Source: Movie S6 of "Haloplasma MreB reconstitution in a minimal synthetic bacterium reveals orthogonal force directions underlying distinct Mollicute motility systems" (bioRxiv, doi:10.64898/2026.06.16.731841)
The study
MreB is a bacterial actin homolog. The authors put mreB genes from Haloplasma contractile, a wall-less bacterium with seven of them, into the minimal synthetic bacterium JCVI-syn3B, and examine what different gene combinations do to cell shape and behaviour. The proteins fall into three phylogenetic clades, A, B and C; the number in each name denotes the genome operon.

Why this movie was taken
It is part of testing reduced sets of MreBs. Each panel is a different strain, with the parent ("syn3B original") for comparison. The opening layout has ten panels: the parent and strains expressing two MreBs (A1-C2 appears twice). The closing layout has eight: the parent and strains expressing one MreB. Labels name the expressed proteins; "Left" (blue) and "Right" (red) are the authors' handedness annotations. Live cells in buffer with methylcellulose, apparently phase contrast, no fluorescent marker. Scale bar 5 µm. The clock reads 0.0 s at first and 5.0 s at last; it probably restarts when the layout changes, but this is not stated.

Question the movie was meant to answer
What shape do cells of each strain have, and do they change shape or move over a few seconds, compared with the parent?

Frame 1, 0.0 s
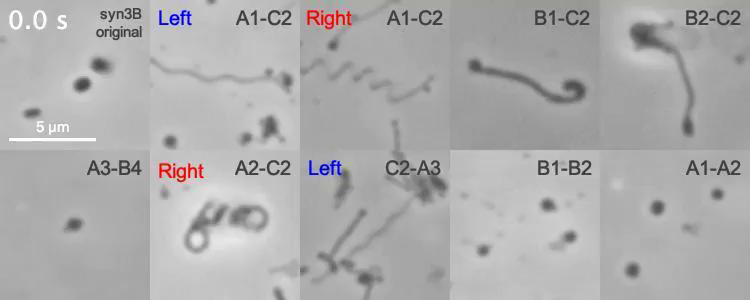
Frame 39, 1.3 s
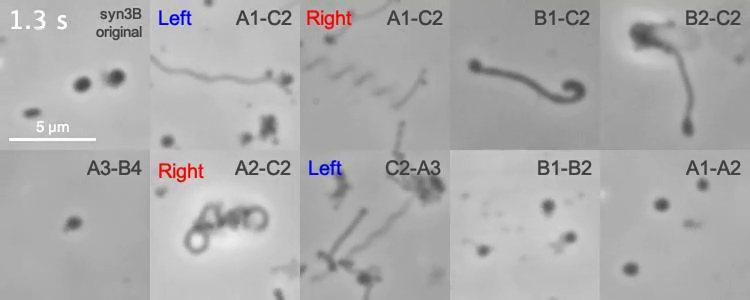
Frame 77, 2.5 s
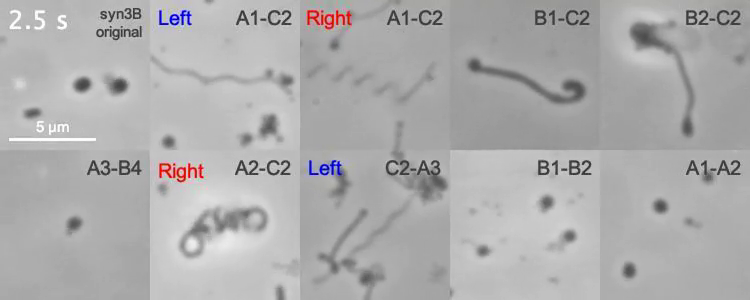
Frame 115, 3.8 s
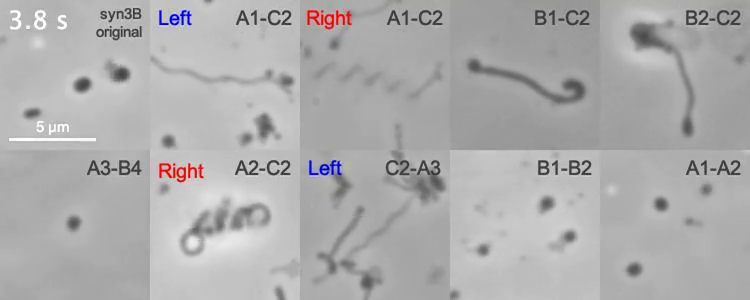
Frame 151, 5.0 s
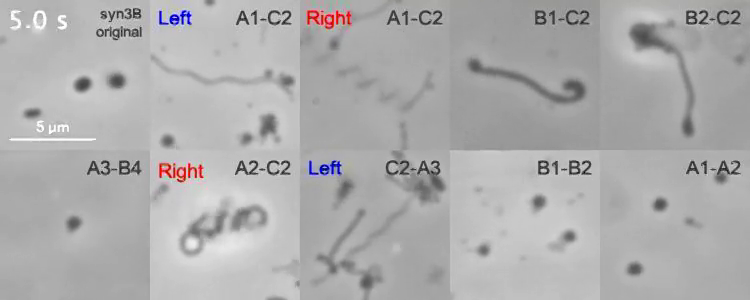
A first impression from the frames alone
Annotated hand goes with helix geometry: left cells are shallow waves, right cells are steep zigzags or coils. Seen: all three cells labelled Left (A1-C2, C2-A3, C2 alone) are extended threads with low-amplitude waves. All three labelled Right (A1-C2, A2-C2, A1 alone) have tighter, larger-amplitude turns, although in A1 these are confined to the middle. The two A1-C2 cells differ in both hand and waveform within one strain. Established: bacterial flagellar filaments switch between discrete forms in which hand, pitch and diameter change together. Inference: MreB scaffolds may have two preferred states, an extended left-handed one favoured by C2 and a tightly curved right-handed one favoured by A1 or A2, with A1-C2 able to adopt either. Hand would then be one readout of a coupled twist-curvature state. The sample is only six selected cells, and hand is the authors' annotation.

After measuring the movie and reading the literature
Left-handed cells look shallow, right-handed ones steep
In six chosen cells, the three labelled left-handed are gently wavy threads and the three labelled right-handed are steep zigzags or coils, but the paper already reports that adding the protein MreB C2 brings left-handed helices, longer pitch and narrower width, so a direct link between hand and shape is not proven.

What could not be tested comes first. The idea that hand and shape are two faces of one filament state needs pitch and width by hand in many cells of one strain, a check of the hand itself, and the A1:C2 ratio per cell. The movie gives one cell of each hand in A1-C2; hand could not be recovered reliably from the pixels; protein ratio is not shown; and fig. S3, the relevant plot, was not supplied.

Cells of the minimal bacterium syn3B that make certain Haloplasma MreBs become thin static helices. Three of three labelled Left are gentle waves and three of three labelled Right are steep zigzags or coils. Slope was measured in five of the six: left threads stay within 12-17° of their axis (90th percentile), while right A1-C2 reaches 52° and right A1 38°. The sixth, A2-C2, is a coil ending in rings 1.2 µm across. The forms hold for five seconds.

Two parts of the first description fail. Pitch overlaps: left C2-A3 and right A1-C2 both repeat at about 1.4 µm. Amplitude overlaps too: the A1 zigzag is no clearly wider than the left A1-C2 wave. A1 is steep because its few turns lie close together. Slope alone separates the groups, and a perfect three-versus-three split arises by chance once in twenty.

Movie S5 adds one Left cell, C2-A3-B4, also shallow.

The paper supplies most of the explanation. A1-only and B1-A1 helices are all right-handed; with C2, about 53% of A1-C2 and 12% of B1-A1-C2 helices are left-handed (Fig. 4D), and helices have larger pitch and smaller width. Hand and geometry may therefore both follow composition, which the panels confound. A2-C2, right-handed and tight despite C2, shows that the partner matters.

A discrete two-state switch, as in flagella, is not shown. None of six cells has both hands or switches. Of five right-labelled cells in movie and Fig. 3, four are steep or tight; the ATPase mutant B1-A1 T160K is a long open wave, by eye about 2.6 µm in pitch. It is a mutant of intermediate amplitude, so it weakens the idea without settling it for A1-C2.

The nearest paper is the source itself. Spiroplasma work shows composition setting helix form but, in the passages read, not this coupling.

Seen: a slope difference in selected cells. Annotated: hand. Untested: cause. What remains new is a within-strain coupling resting on two cells.

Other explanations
(1) Discrete coupled twist-curvature states, as in flagella (about 15%). For: two contrasting forms within A1-C2 (one cell of each); flagellar precedent. Against: 0 of 6 cells shows both hands or a switch; of 5 right-labelled cells in movie plus Fig. 3, 4 are tight or steep and 1, B1-A1 T160K, is a long open wave (by eye about 2.6 µm pitch, 0.5 µm peak-to-peak). That is a mutant with intermediate amplitude, so it weakens but does not exclude the idea.
(2) Selection of examples and small numbers (about 15%). For: one chosen cell per panel, 1/20 chance split. Against: S5 and the strain-level fig. S3 statement agree in direction.
(3) Imaging or labelling effect (about 5%). For: one focal plane hides the return strokes; hand is not independently recoverable; the Methods passages read give no procedure for it. Against: the slope difference is large and stable over 5 s.

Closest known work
Nearest: the source preprint (10.64898/2026.06.16.731841, opened): same cells, hand by strain, C2 effect on pitch and width; left as new is only the within-strain, cell-by-cell coupling of hand with slope, seen in one cell of each hand. PMC9710875 (opened at passages): Spiroplasma MreB pairs in syn3B; 3-2 cells form right-handed helices, 4-1 rarely short right-handed ones; composition sets form, no hand-geometry coupling in the passages read. PMC9663586 (opened at passages): Spiroplasma MreBs or fibril in Mycoplasma capricolum; pitch varies with protein set, both hands illustrated, no coupling in the passages read. PMC8432965 (opened at passages): Spiroplasma switches hand along the body. PMC3605589 (opened at passages): flagellar filaments have 12 forms, each with its own curvature and twist; same logic, unrelated protein. PMC7075873 (abstract only): MreB filament twist depends on nucleotide and membrane binding.

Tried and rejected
Pitch and amplitude as discriminators (both overlap). First trace of C2 jumped onto neighbouring cocci (replaced by a narrow band). Peak-based pitch of A1 failed, too few turns. Recovering hand from stroke darkness: clear in right A1-C2, inconclusive elsewhere. T160K could be judged only by eye from the figure, since figures are not available to the scripts. Searches for the same coupling in MreB cells returned none.

